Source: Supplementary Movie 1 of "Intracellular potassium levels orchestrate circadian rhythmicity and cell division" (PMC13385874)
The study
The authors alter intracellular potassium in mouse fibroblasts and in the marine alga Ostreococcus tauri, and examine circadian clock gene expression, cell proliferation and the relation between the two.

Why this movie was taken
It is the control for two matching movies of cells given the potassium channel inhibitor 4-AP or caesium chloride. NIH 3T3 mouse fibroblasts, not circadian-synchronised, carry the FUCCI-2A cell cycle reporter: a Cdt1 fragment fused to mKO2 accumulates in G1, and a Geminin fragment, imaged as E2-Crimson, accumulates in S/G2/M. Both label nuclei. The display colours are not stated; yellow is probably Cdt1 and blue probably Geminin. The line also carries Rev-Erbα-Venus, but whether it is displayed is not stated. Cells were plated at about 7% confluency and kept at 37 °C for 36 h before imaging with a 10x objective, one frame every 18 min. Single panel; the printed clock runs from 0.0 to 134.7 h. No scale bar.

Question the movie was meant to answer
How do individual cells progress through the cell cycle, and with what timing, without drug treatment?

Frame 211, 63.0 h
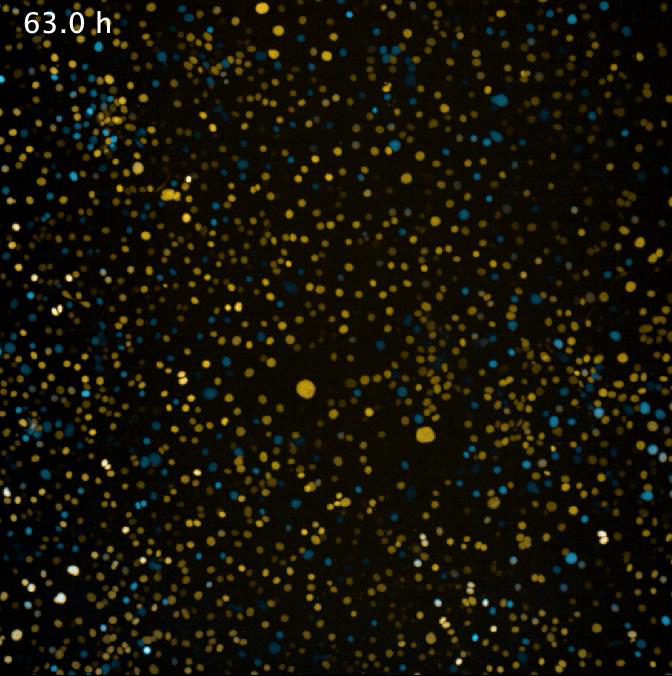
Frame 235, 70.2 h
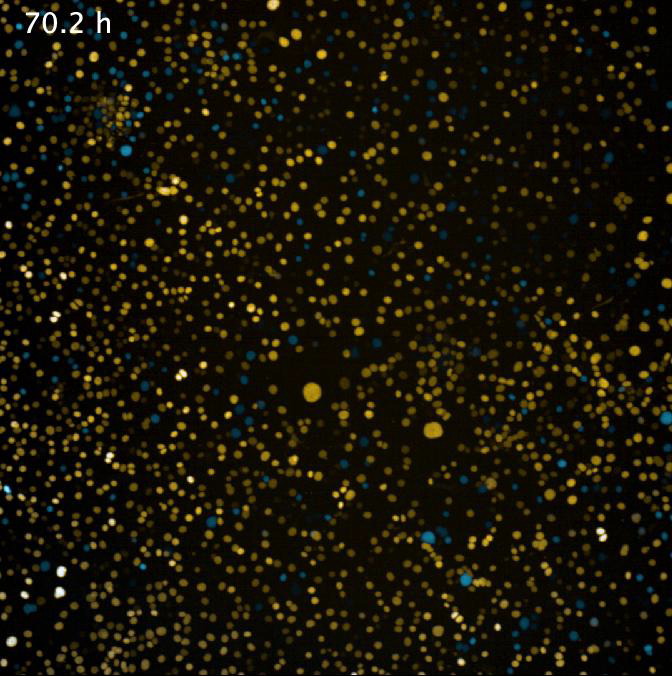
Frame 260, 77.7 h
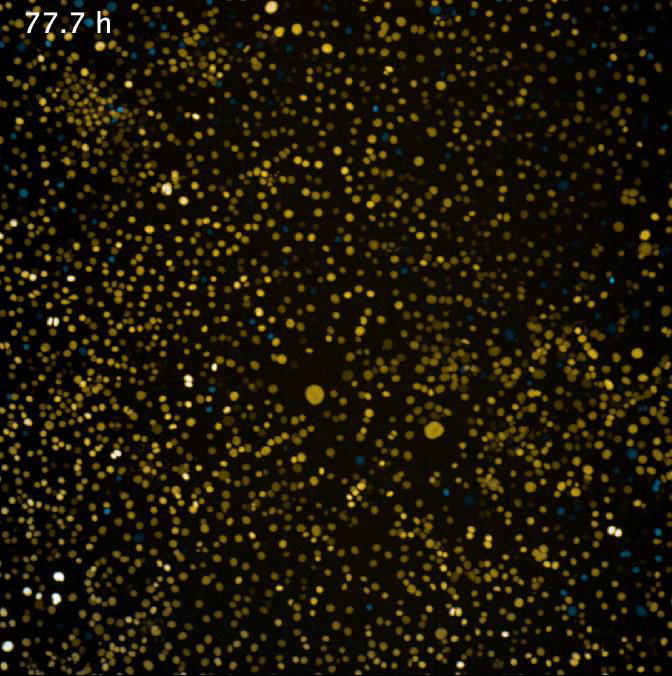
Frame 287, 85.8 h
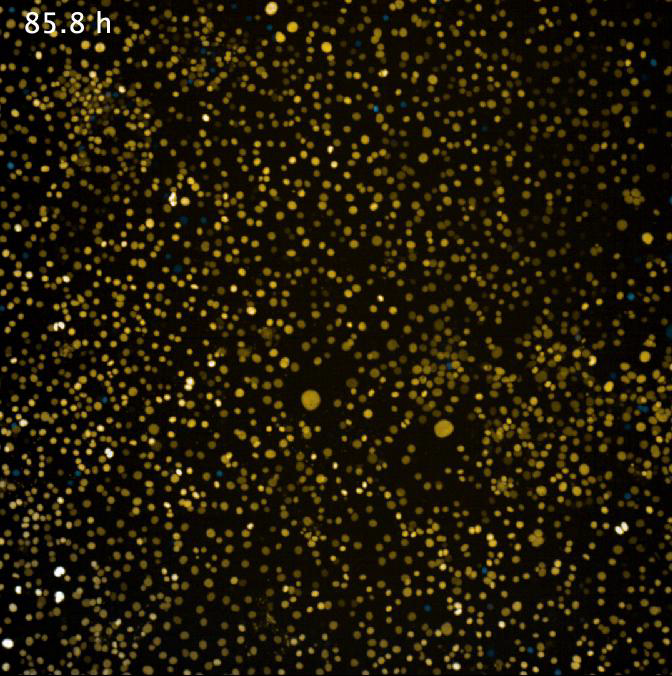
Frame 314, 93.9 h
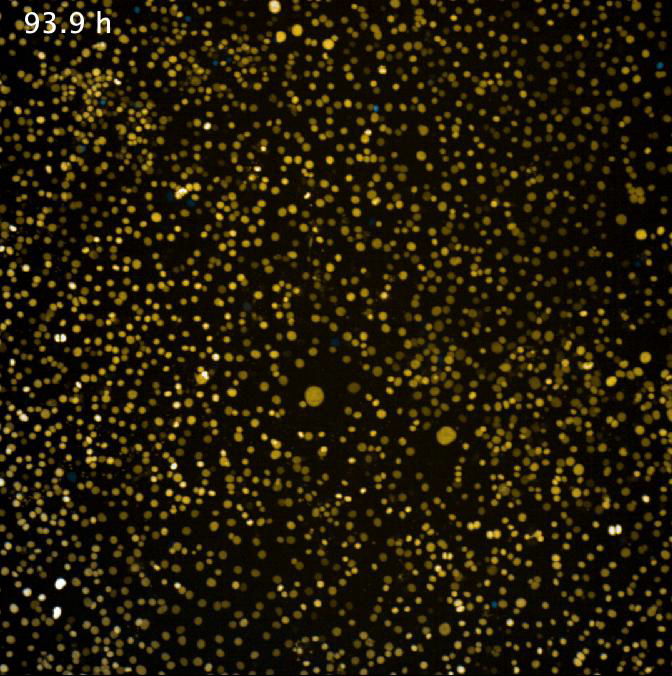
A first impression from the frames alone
Arrest shows hysteresis: at the same cell number, cells cycle on the way up but not on the way down. Counts in the notes give about 1,600 nuclei at 63 h with roughly a fifth Geminin-dominant. After the late loss there are about 1,640 nuclei at 133 h with no convincing Geminin switch, even though gaps have opened at the left and centre. If contact alone held the cells in G0/G1, thinning to the earlier density should have let some re-enter S phase. The culture therefore seems to remember its dense period. Inferred causes are growth-factor exhaustion, deepening quiescence, conditioned medium or accumulated light damage. Cell area and true coverage are not visible, so equal nuclear number may not mean equal contact.

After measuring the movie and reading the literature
Thinned-out fibroblasts do not resume dividing
In one untreated dish of mouse fibroblasts that thinned from about 2,200 to 1,638 nuclei, no tracked cell was seen to start copying its DNA in the last 20 hours, although a fifth of cells were past that point at the same number earlier; spent medium is the likelier cause but was not tested.

What was not tested comes first: nobody changed the medium, cell borders are invisible, and there is one control field. The cause of the arrest is therefore inferred.

The first reader's observation holds. The control field grows from 205 nuclei to about 2,200 at 90 h and thins to 1,638 at 133 h. At 1,616 nuclei on the way up, 315 are Geminin-dominant; at 1,638 on the way down two objects score blue, one a speck present since 0 h and one faint at the edge. S entry, scored from tracks, falls from 0.19 per yellow-cell-hour at 36-42 h to 0.054 at 60-66 h, and after 114 h there are 0 entries in about 27,000 cell-hours. Density-matched rates predict 856 entries in 120-135 h; none are seen. Gap-edge nuclei are blue in 50 of 259 cases early and 0 of 288 late. Sites at or below the 63 h median density for 25 h give 1 of 956, against 469 of 2,342 earlier; truly open gaps are younger, so delay in reaching S may contribute.

The interpretation is partly supported. In this field present nuclear density alone does not set S entry. That is not yet cell memory. At 61-66 h the blue fraction is about 0.2 from sparse to fuller neighbourhoods, and about 0.1 throughout at 70-73 h, as a shared medium would give. The Methods describe 36 h of culture before imaging, in MOPS-buffered medium with no change mentioned, and nuclear loss with speckle suggests a failing environment.

Several results go against a pure medium account. Entry falls with local density at 48-60 h, and about ten-fold at 72-84 h. In late 4-AP, cells with more neighbours are less often blue. Cell-hours in the field do not order the three wells. Isolated 4-AP cells go from 30% to 10% blue, but that drug arrests cells by itself. Caesium cells remain 33% blue at 133 h, which speaks against light damage, but they were never crowded and are drugged. Contact and medium probably act together.

The paper plots the control plateau; in the parts read I found no treatment of the asymmetry. Nearest opened work is PMC4671069, where 3T3 cells facing a scratch do re-enter; PMC8912726 shows quiescence deepening in starved fibroblasts. What remains new is a small, one-well measurement of ordinary saturation behaviour, with a low chance of real crowding memory.

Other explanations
1. Local contact sets the arrest and survivors keep contact by spreading, about 17%. For: local-density trends at 48-60 h, 72-84 h and late 4-AP; nuclear area 38 to 47 px; cell borders unseen. Against: flat at 61-66 h; gap-edge 0/288 late. 
2. Deepened quiescence (true cell memory), about 15%. For: known in starved fibroblasts; 1/956 blue at sites thinned for 25 h. Against: nothing was replenished, so responsiveness was never tested; arrest did not follow local crowding at 61-66 h. 
3. Lag alone (blue cells at 63 h committed at lower density; thinned cells need many hours to reach S), about 10%. For: field under 1,800 nuclei only from about 122 h; open gaps are young. Against: entry continued on the way up, 46/7,639 at N 1,936, against 1/9,184 at N 1,970 on the way down and 0 afterwards. 
4. Light damage or senescence, about 5%. For: repeated high-power imaging. Against: CsCl cells cycle at 133 h, drug-confounded. 
5. Reporter or display loss, about 3%. Against: persistent blue objects here and blue nuclei late in Movies 2 and 3; very dim Geminin not excluded.

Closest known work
Nearest: PMC4671069 (opened, passages): contact-inhibited Swiss 3T3 re-enter the cycle after dilution, and cells facing a scratch make DNA within 24 h. Same: 3T3 arrest at confluence, gap edges. Differs: those cells re-enter; medium handling after the scratch was not established here. 
PMC8912726 (opened, passages): fibroblasts quiescent 8 rather than 4 days exit less readily even under flow; raises nutrient depletion in static medium as the alternative. Differs: serum starvation and serum challenge, no density change. 
PMC5567331 (opened, passages): quiescence exit remembers preceding growth and division; serum starvation, not crowding. 
Search results only, not opened: PMC2009998 (quiescent 3T3 monolayers and plasminogen activation), PMC4299496 (NIH3T3 clock and division coupling). 
From memory, untested: classical serum-factor depletion setting 3T3 saturation density. 
Left as new: only the unperturbed single-field measurement that S entry does not return as density falls.

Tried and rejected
First nucleus detector over-counted halos and was replaced. One long segmentation run gave no output and was rerun in pieces. Low-threshold blue search was noise-dominated late. A field cell-hours consumption model does not fit the three wells. My first reading that local density hardly matters was too broad and is narrowed to 61-73 h. Frame repeats, loss of blue display and lag alone were checked and are not favoured. Cell borders, pH, medium and death rate per cell could not be measured.

